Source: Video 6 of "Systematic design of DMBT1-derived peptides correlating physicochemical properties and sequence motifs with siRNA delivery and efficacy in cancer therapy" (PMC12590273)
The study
The authors design cell-penetrating peptides based on the human protein DMBT1, mix them with siRNA to form non-covalent complexes, and test how these complexes behave in cultured cancer cells and in mice.

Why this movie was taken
It is one of six matching movies, one per peptide; by its caption this one is peptide CHP2R (no peptide name is printed in the frames). A375 human melanoma cells expressed a GFP early-endosome marker (BacMam, green). The siRNA carries Alexa Fluor 555 (red, 50 nM). Cells in suspension were incubated with the complexes for 30 min at 37 °C, washed, and reseeded in fresh medium with 2.5% serum before imaging. A single panel shows red and green merged over bright field, from an IncuCyte at 20×. The caption gives one image every 30 min; the printed clock runs from 0 h to 21 h 52 min. Scale bar 200 µm; field 0.79 × 0.58 mm.

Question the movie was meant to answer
Where is the labelled siRNA relative to the cells and the early-endosome marker, and does this change over time?

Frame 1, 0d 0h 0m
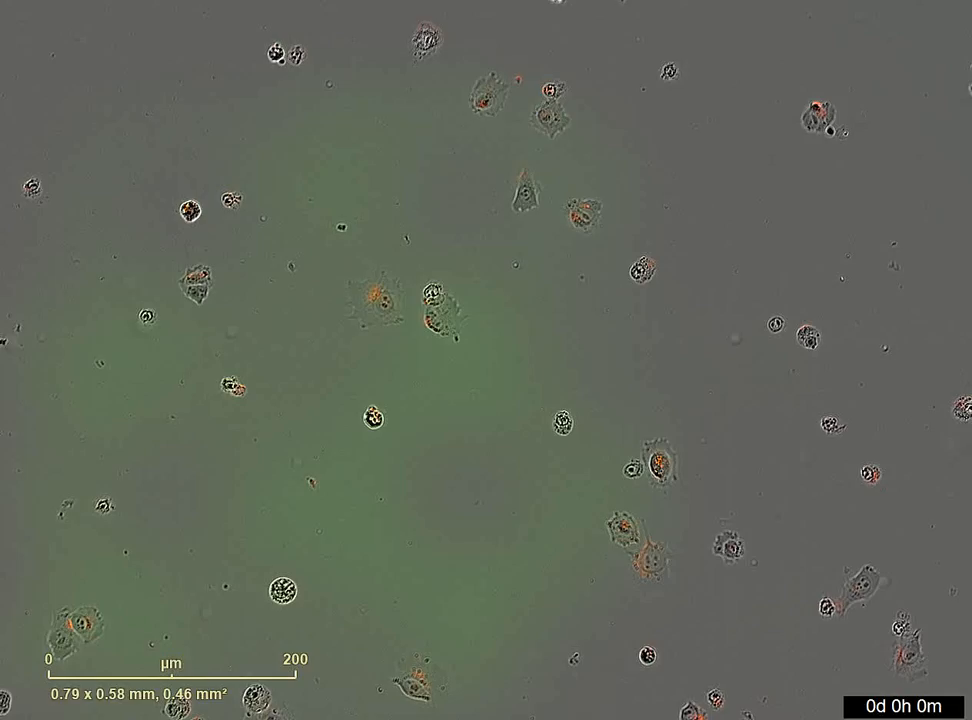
These A375 melanoma cells have already taken up or bound siRNA and are now settling back onto the plate. CHP2R holds the siRNA in a non-covalent complex. Cell-penetrating peptides of this kind are generally positively charged, so their complexes stick to cell-surface glycosaminoglycans and are largely endocytosed. Cargo then passes from early endosomes towards late endosomes and lysosomes, and only siRNA that escapes into the cytosol can load RISC and silence its target. Because unbound complex was washed away, the movie mainly follows the fate of one 30-minute load: whether it stays on the surface, enters early endosomes, moves inward, disperses or fades.

The sparse cells are at mixed stages of reattachment: some have flattened with ruffled or pointed edges, while many remain round, either still attaching or dying. Alexa 555 already marks many cells and little of the space between them. In several spread cells it clusters beside or over the nucleus, suggesting vesicles gathered there, while on some round cells it forms patches at the rim that could still be surface-bound. The GFP signal forms broad patches extending across cell-free areas, probably background, so no early endosomes can be picked out and colocalization cannot be judged yet. Nor can this label distinguish intact from degraded siRNA.

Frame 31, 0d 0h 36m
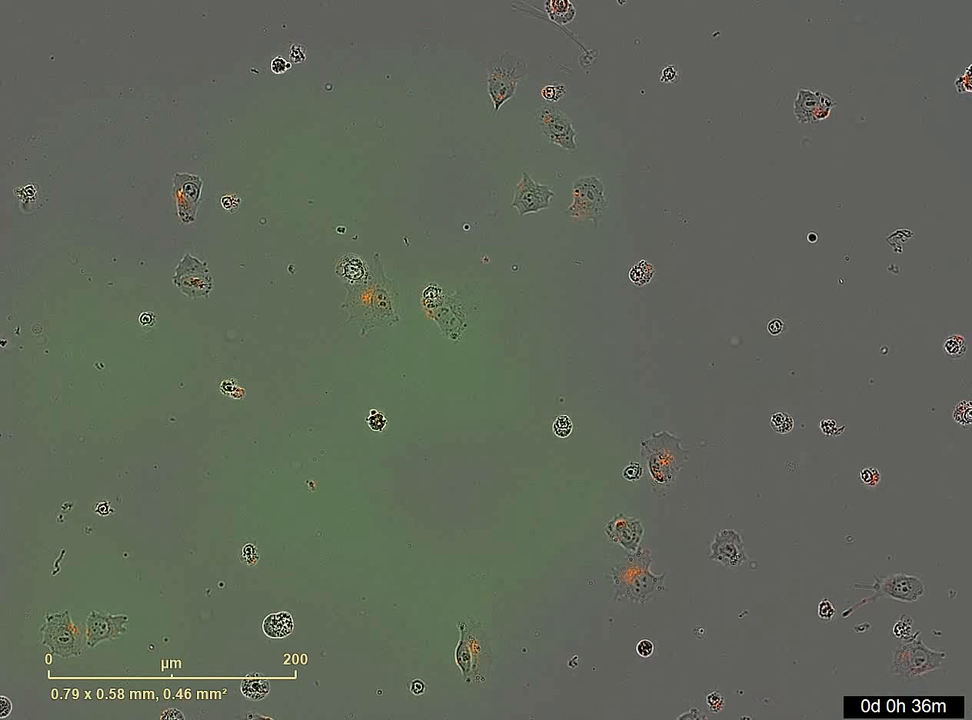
The surviving melanoma cells are rebuilding their adhesions and beginning to crawl, carrying their siRNA load with them. One loaded round cell has apparently flattened into an elongated one, with its nucleus now visible and Alexa 555 concentrated alongside it. Two touching cells have separated, and another has drawn out a long, thin tail, probably a trailing edge still stuck to the plate. Several small round cells have barely changed, so they may be dying, while a few new round ones have drifted in.

In one spreading cell, scattered siRNA signal has gathered into a compact patch near the nucleus, and another cell keeps its earlier juxtanuclear cluster. This fits endosomes being carried inward, probably by dynein along microtubules, although flattening also makes clusters easier to see. No cell shows obvious diffuse cytosolic signal, but a small escaped fraction could be too dim to detect. The GFP haze stays put while cells move, strengthening the view that it is background.

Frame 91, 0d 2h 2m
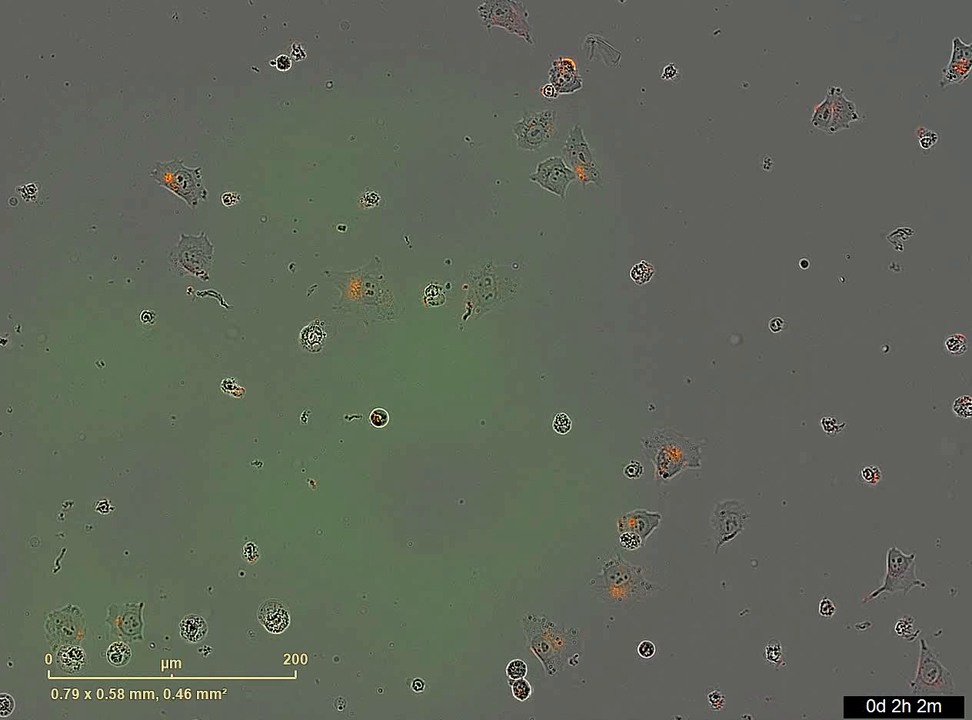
The attached melanoma cells are spreading and migrating while keeping most of their siRNA in compact perinuclear stores. A narrow loaded cell has apparently crawled tens of micrometres and flattened, two strongly loaded rounded cells have begun to spread, and the long-tailed cell has shortened its tail, consistent with its rear adhesions releasing.

In one star-shaped cell, the Alexa 555 cluster has moved from one side of the nucleus to the other yet remains compact. Its vesicles probably follow the microtubule-organizing centre as the cell reorients, although nuclear rotation could contribute. Another cell has gathered scattered signal into a patch at one end. These patterns favour siRNA held in endosomes or lysosomes over widespread cytosolic release. One cell has lost much of its visible signal, perhaps through dispersal, fading or a focus change.

Many round cells still have not spread, making death or failed attachment more likely. GFP still resolves no endosomes.

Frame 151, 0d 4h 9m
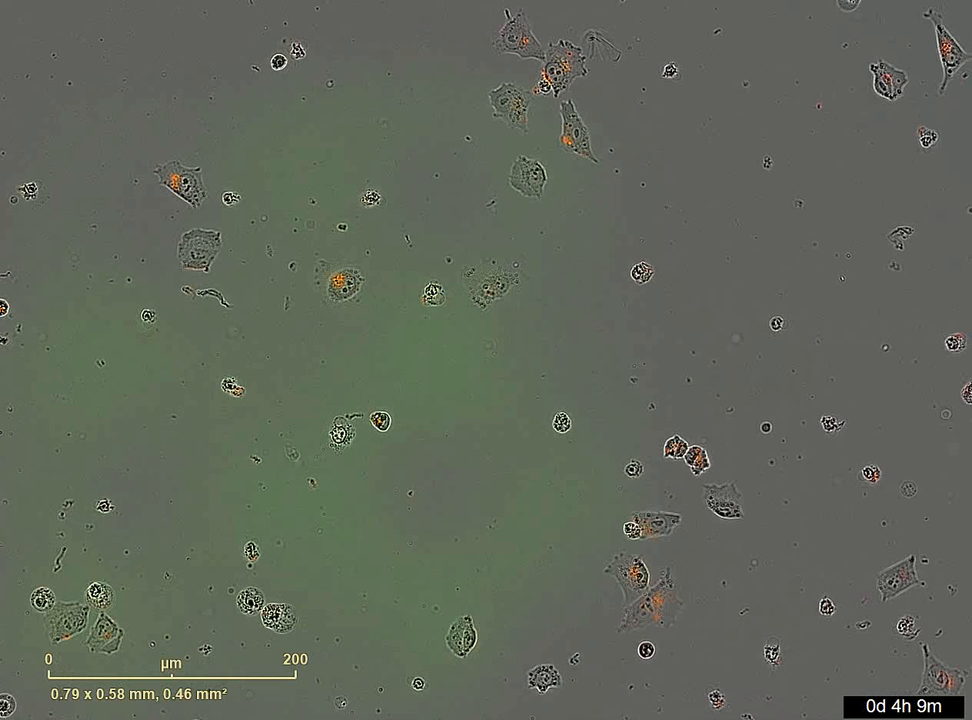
One siRNA-loaded melanoma cell has probably divided and shared its cargo. Spread and heavily loaded at the start, it first drew in its edges, and two touching rounded cells, both carrying Alexa 555, now occupy its place. Retraction before division, as adhesions and cortex are remodelled for mitosis, fits this sequence. No mitotic figure is visible, so a neighbour rounding up against it remains possible. If they are daughters, endosomes or lysosomes were partitioned between them, and each further division would dilute the original 30-minute dose.

Near the upper edge of the field, a rounded cell with a bright arc at its rim has spread, and its siRNA now appears as scattered puncta over the cell body. Surface-bound complex may have been internalized, or spreading may have exposed vesicles already inside. A broad spread cell left of centre has pulled in its edges yet keeps its cluster beside the nucleus, so the store withstands shape change. Widespread cytosolic release is still not visible, and GFP adds no endosomal information.

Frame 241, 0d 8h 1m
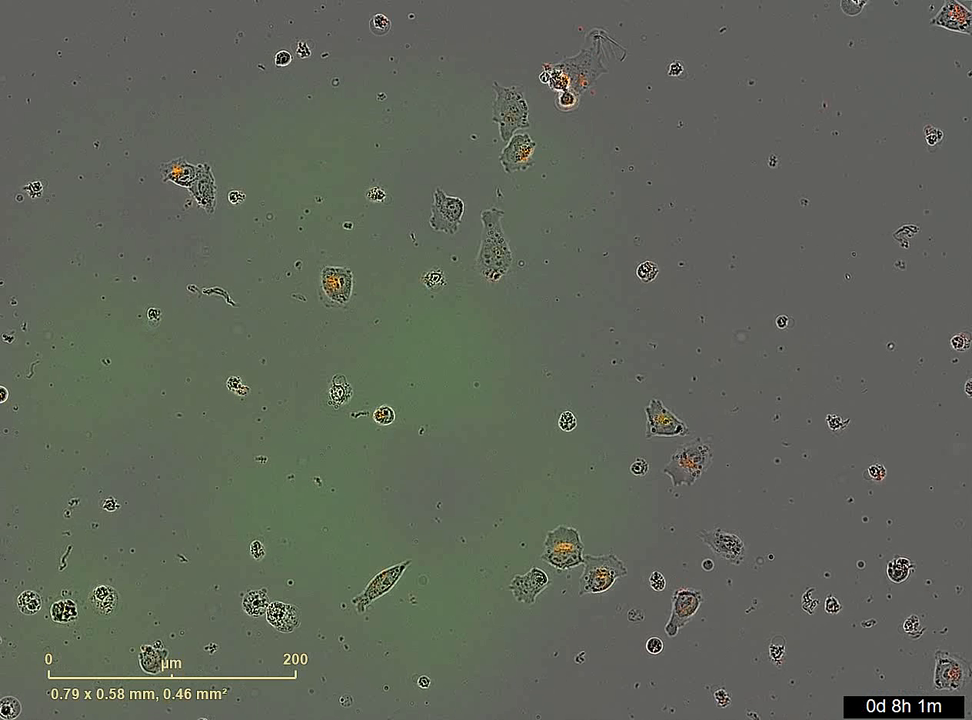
The two rounded, siRNA-loaded cells have re-spread and separated, each keeping an Alexa 555 cluster near its nucleus, which strengthens the case that they are daughters. After mitosis, cells rebuild adhesions and the microtubule array that gathers endosomes and lysosomes inward, so each daughter would recover a smaller central store. In one of them, right of centre, a GFP-channel signal has begun to appear over the siRNA store since about 6 h 28 min and reaches roughly three quarters of the Alexa 555 signal in the merged display, against about one third in its sister. It could be early-endosome marker building up in siRNA-bearing vesicles, or autofluorescence.

Near the upper edge, the cell with scattered puncta drew in and was replaced by two touching rounded bodies that carry siRNA; this may be a second division, but they have not yet flattened, so death remains possible.

Two weakly labelled, previously spread cells, one low on each side of the field, have rounded into lobed and then dark, granular bodies, which suggests apoptotic blebbing. Whether siRNA, peptide or replating stress contributed cannot be told here.

Elsewhere, three touching cells have moved apart with their perinuclear clusters intact, so retention in vesicles still fits best.

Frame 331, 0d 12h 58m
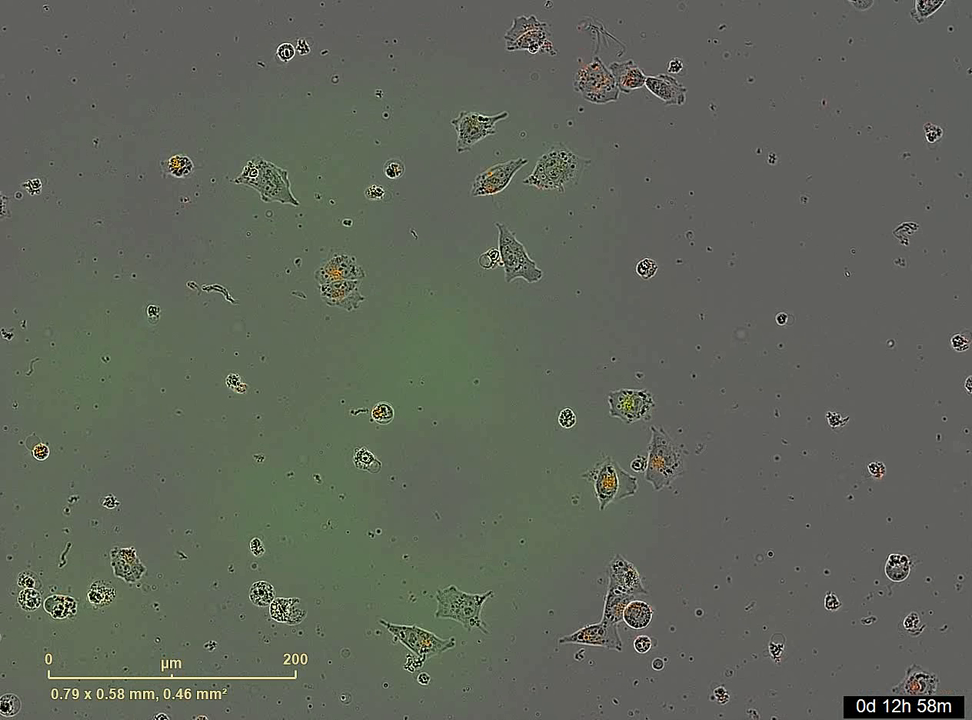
The melanoma cells keep dividing and sharing their siRNA load. Left of centre, one heavily loaded spread cell retracted into two touching, blebby bodies, which then flattened side by side into cells that each hold Alexa 555 beside the nucleus. Blebbing here fits mitotic exit rather than apoptosis, since both cells survived. A second loaded cell, lower in the field, also became a rounded pair; spread cells now lie nearby, but crowding obscures which are its progeny. Near the upper edge, spread siRNA-carrying cells have replaced the rounded pair, favouring division over death there. By contrast, the strongly loaded cell toward the upper left that flattened in the first hour has now rounded up, to divide or to die.

The GFP-channel signal in one daughter of the first division has kept rising over its siRNA store and now slightly exceeds the Alexa 555 signal there, moving with the cell, unlike the haze. Its sister, which inherited the same load, remains mainly Alexa 555. Weaker GFP-channel signal is also growing over siRNA clusters in other cells. Bleed-through from Alexa 555 should track that dye, so marker expression or autofluorescence is likelier; single vesicles are not resolved. No obvious cytosolic release is visible.

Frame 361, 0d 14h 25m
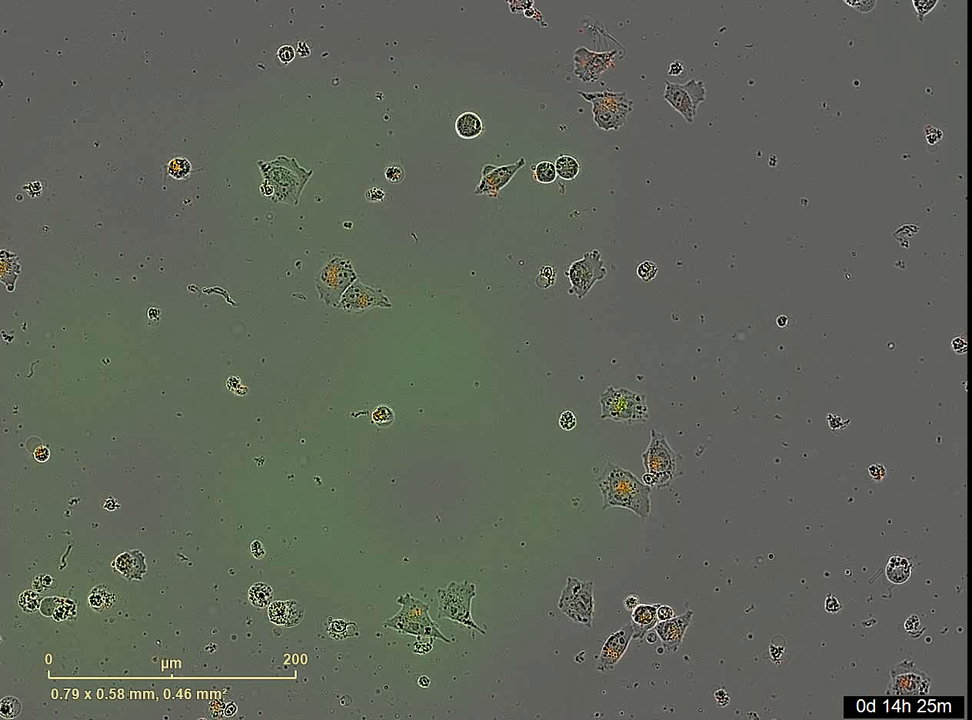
Division continues among the melanoma cells, including those with little siRNA. Near the upper centre, a large, weakly labelled spread cell has been replaced within about 90 minutes by two touching round cells, most likely fresh daughters. Its spread neighbour has rounded into a smooth, bright-rimmed sphere, consistent with mitotic entry, though no chromosomes are resolved. Alexa 555 is visible mainly at the edge of one presumed daughter, so the small load may have been split unevenly. The loaded cell toward the upper left is still a single granular sphere about 90 minutes after it was seen rounded, which is long for mitosis and makes death more likely.

The earlier daughters left of centre have flattened and spread, each keeping its siRNA beside the nucleus. Cells at the upper edge and in the lower cluster have also moved apart, and one right of centre has broadened around a compact store. That cargo stays concentrated through spreading supports continued vesicular retention, without obvious cytosolic release.

The cell with the strong GFP-channel signal retains it near the nucleus, and it is no longer alone: about a third of the larger siRNA clusters now carry a GFP-channel signal more than half as strong as their Alexa 555. The overlap is therefore shared across cells, but it still cannot separate early-endosome marker from autofluorescence.

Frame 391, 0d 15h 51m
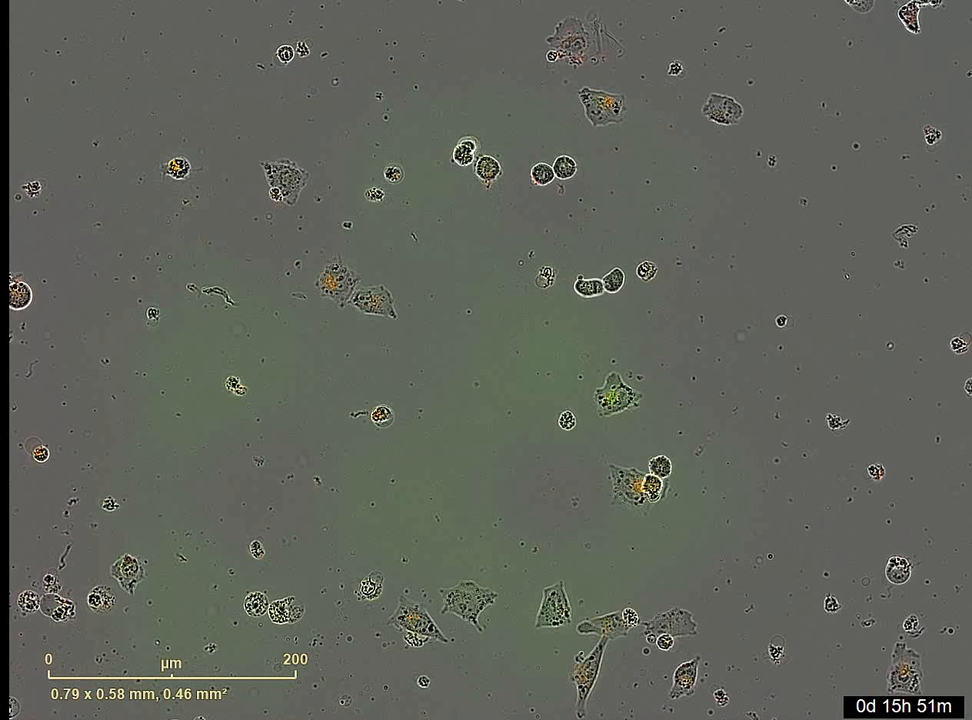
Several melanoma cells are rounding or dividing at about the same time. A weakly labelled spread cell right of centre has been replaced by touching rounded bodies, probably a fresh or still-separating daughter pair. Just below the cell with the strong GFP-channel signal, its sister from the first division has itself rounded into two bodies, so this lineage appears to be dividing again after roughly 10 to 12 hours; A375 cultures elsewhere doubled in about 12 to 15 h [PMC8167853]. Alexa 555 is clearest in one body, suggesting unequal inheritance, although overlap with the adjacent spread cell obscures the split. Another loaded cell, at the left edge, has become a bright-rimmed sphere, consistent with mitotic entry.

At upper centre, the earlier sphere is now lobed, perhaps dividing, and the spread cell beside it has apparently rounded, with siRNA left at its base. The presumed daughters nearby remain round after about 86 minutes, so delayed spreading or death remains possible.

In the lower cluster, cells have flattened and dispersed with compact stores, still favouring vesicular retention. The GFP haze has jumped sideways as a block by roughly 80 to 100 µm while the cells stayed in place, so it belongs to the imaging field rather than to them. The GFP-channel signal over siRNA stores did not jump with it.

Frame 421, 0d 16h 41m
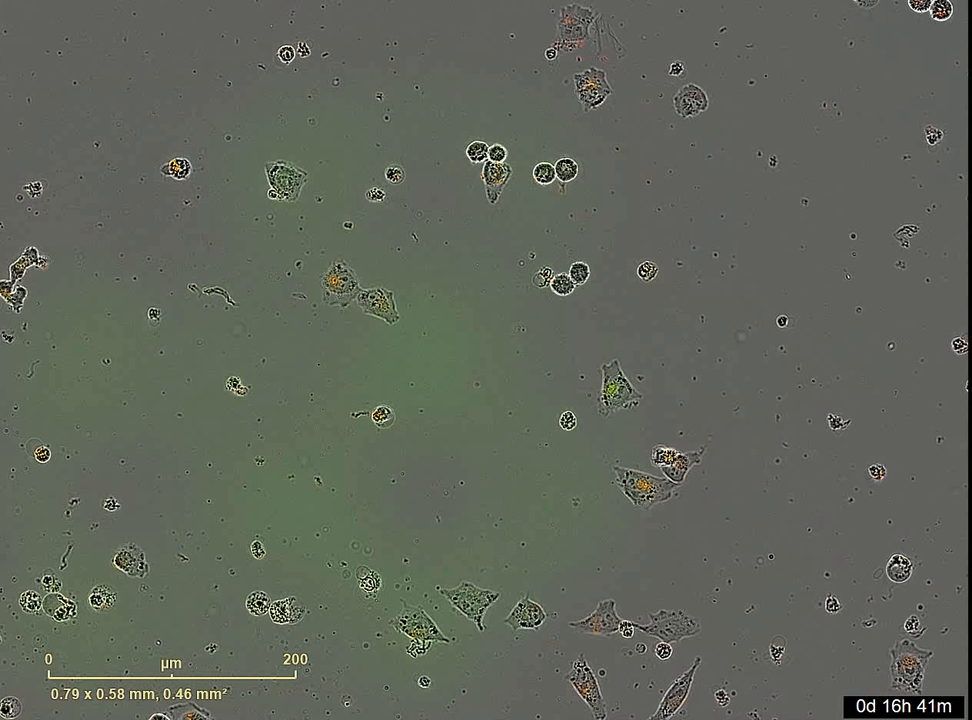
The melanoma cells are completing several divisions. The bright-rimmed, siRNA-loaded sphere at the left edge has become two irregular, blebby bodies, fitting cytokinesis and early re-spreading. The lobed sphere at upper centre has resolved into two round cells, supporting mitosis. Its siRNA-carrying neighbour is now elongating instead of forming an obvious pair, so its rounding may have been temporary retraction.

Below the cell with the GFP-like signal, one of the two rounded bodies has apparently flattened while the other stays round and brightly loaded. This supports an uneven split of vesicles, although a round cell also concentrates its signal in projection. The pair right of centre is now two distinct spheres, while the older round pair at upper centre remains unspread about 2 h 16 min after it was noted, leaving its fate uncertain.

Spread cells keep compact siRNA stores as they crawl, without obvious cytosolic release. Many small, granular round cells barely change, consistent with their being dead.

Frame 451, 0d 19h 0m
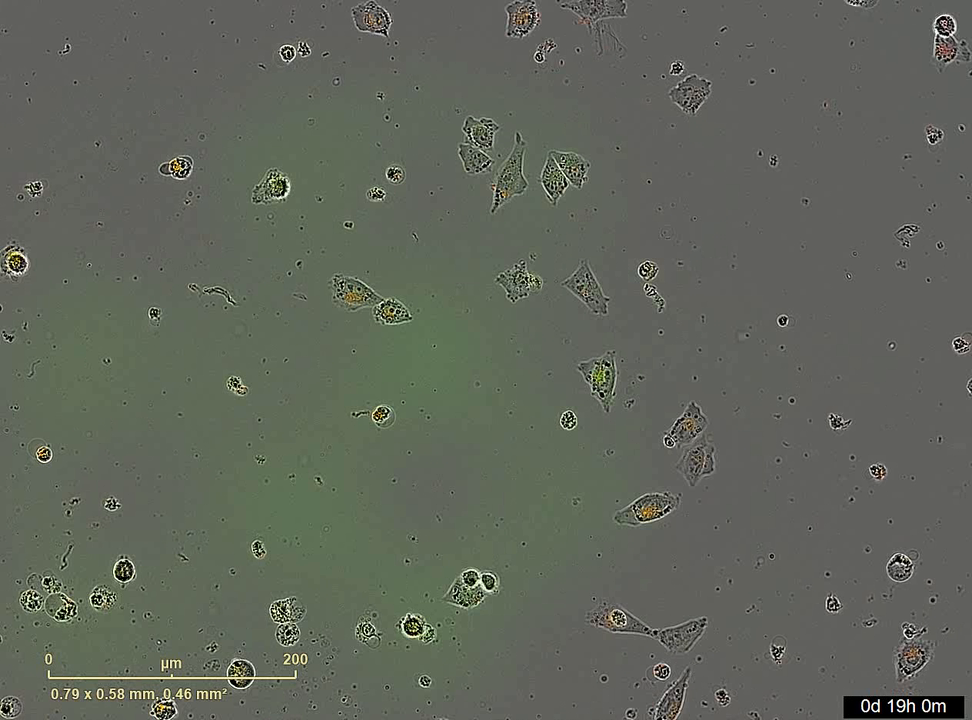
The melanoma daughters are now flattening and moving apart, which settles earlier doubts. Both round pairs at upper centre have become spread cells, including the pair I thought might be dying, so its spreading was only delayed. The pair right of centre has separated by several tens of micrometres; both daughters show little Alexa 555.

Below the cell with the GFP-like signal, the brightly loaded sphere and its neighbour have been replaced by two spread cells, each with siRNA near the nucleus. My case for a strongly unequal split is therefore weaker: rounding probably stacked the vesicles and exaggerated the difference.

Several lower-left cells have rounded, some with bright rims and concentrated siRNA, consistent with mitotic entry, though death cannot be excluded. At the left edge only one loaded round body remains visible, leaving that pair's fate open. In the lower cluster, a granular round body now overlaps a loaded cell, perhaps being engulfed or merely lying over it. Most spread cells' siRNA remains clustered, without obvious cytosolic release.

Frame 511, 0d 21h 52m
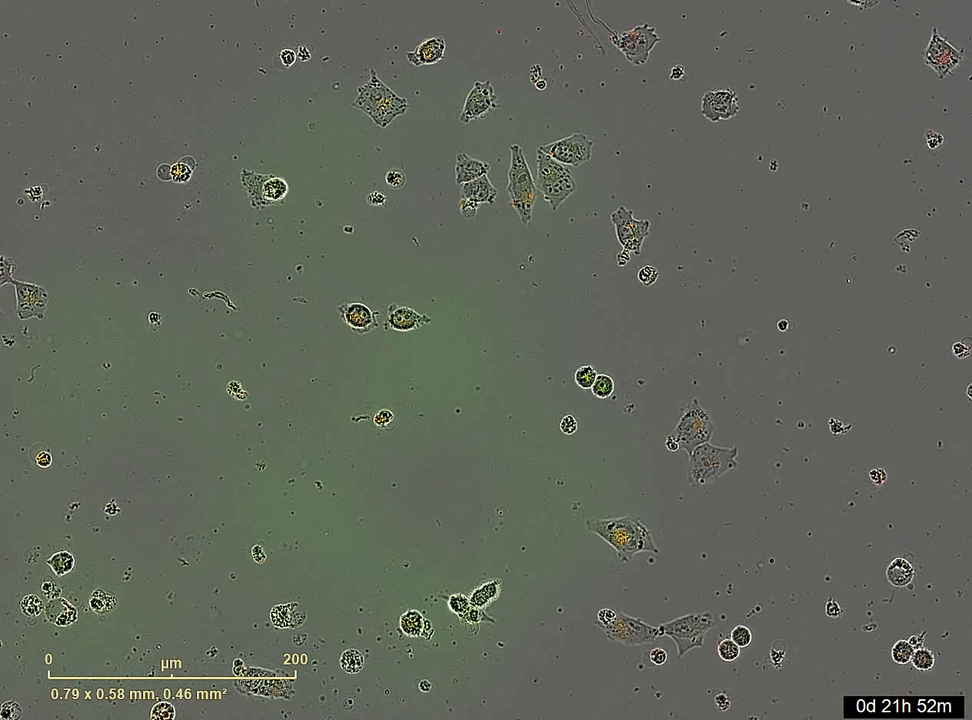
The melanoma cells are still dividing near 22 hours, passing their vesicles on. The cell with the strong GFP-channel signal has been replaced by two touching spheres that both carry it, as expected of inherited organelles. Born in the first division, it has divided about 16 to 18 hours later, so both first-generation daughters have now probably divided. Two siRNA-loaded spread cells, one in the lower cluster and one at lower right, have apparently also become round pairs, each probably splitting its dose.

At the left edge, the loaded round body spread within the first hour and a second spread cell now adjoins it, suggesting that pair survived. A lower-left sphere also flattened, arguing against death there. A loaded cell left of centre has retracted, perhaps entering mitosis. The granular body I thought might be engulfed now sits at its neighbour's edge, so it was probably lying over it. The strongly loaded cell toward the upper left is still round and has ballooned into large clear blebs, so it probably died with its siRNA inside.

Most spread cells still hold compact perinuclear siRNA, and most larger stores now carry an overlapping GFP-channel signal. Overall, the movie supports prolonged vesicular retention with dilution by division, without obvious cytosolic release, though a small escaped fraction could be missed. The overlap leaves the early-endosome marker and autofluorescence undistinguished.

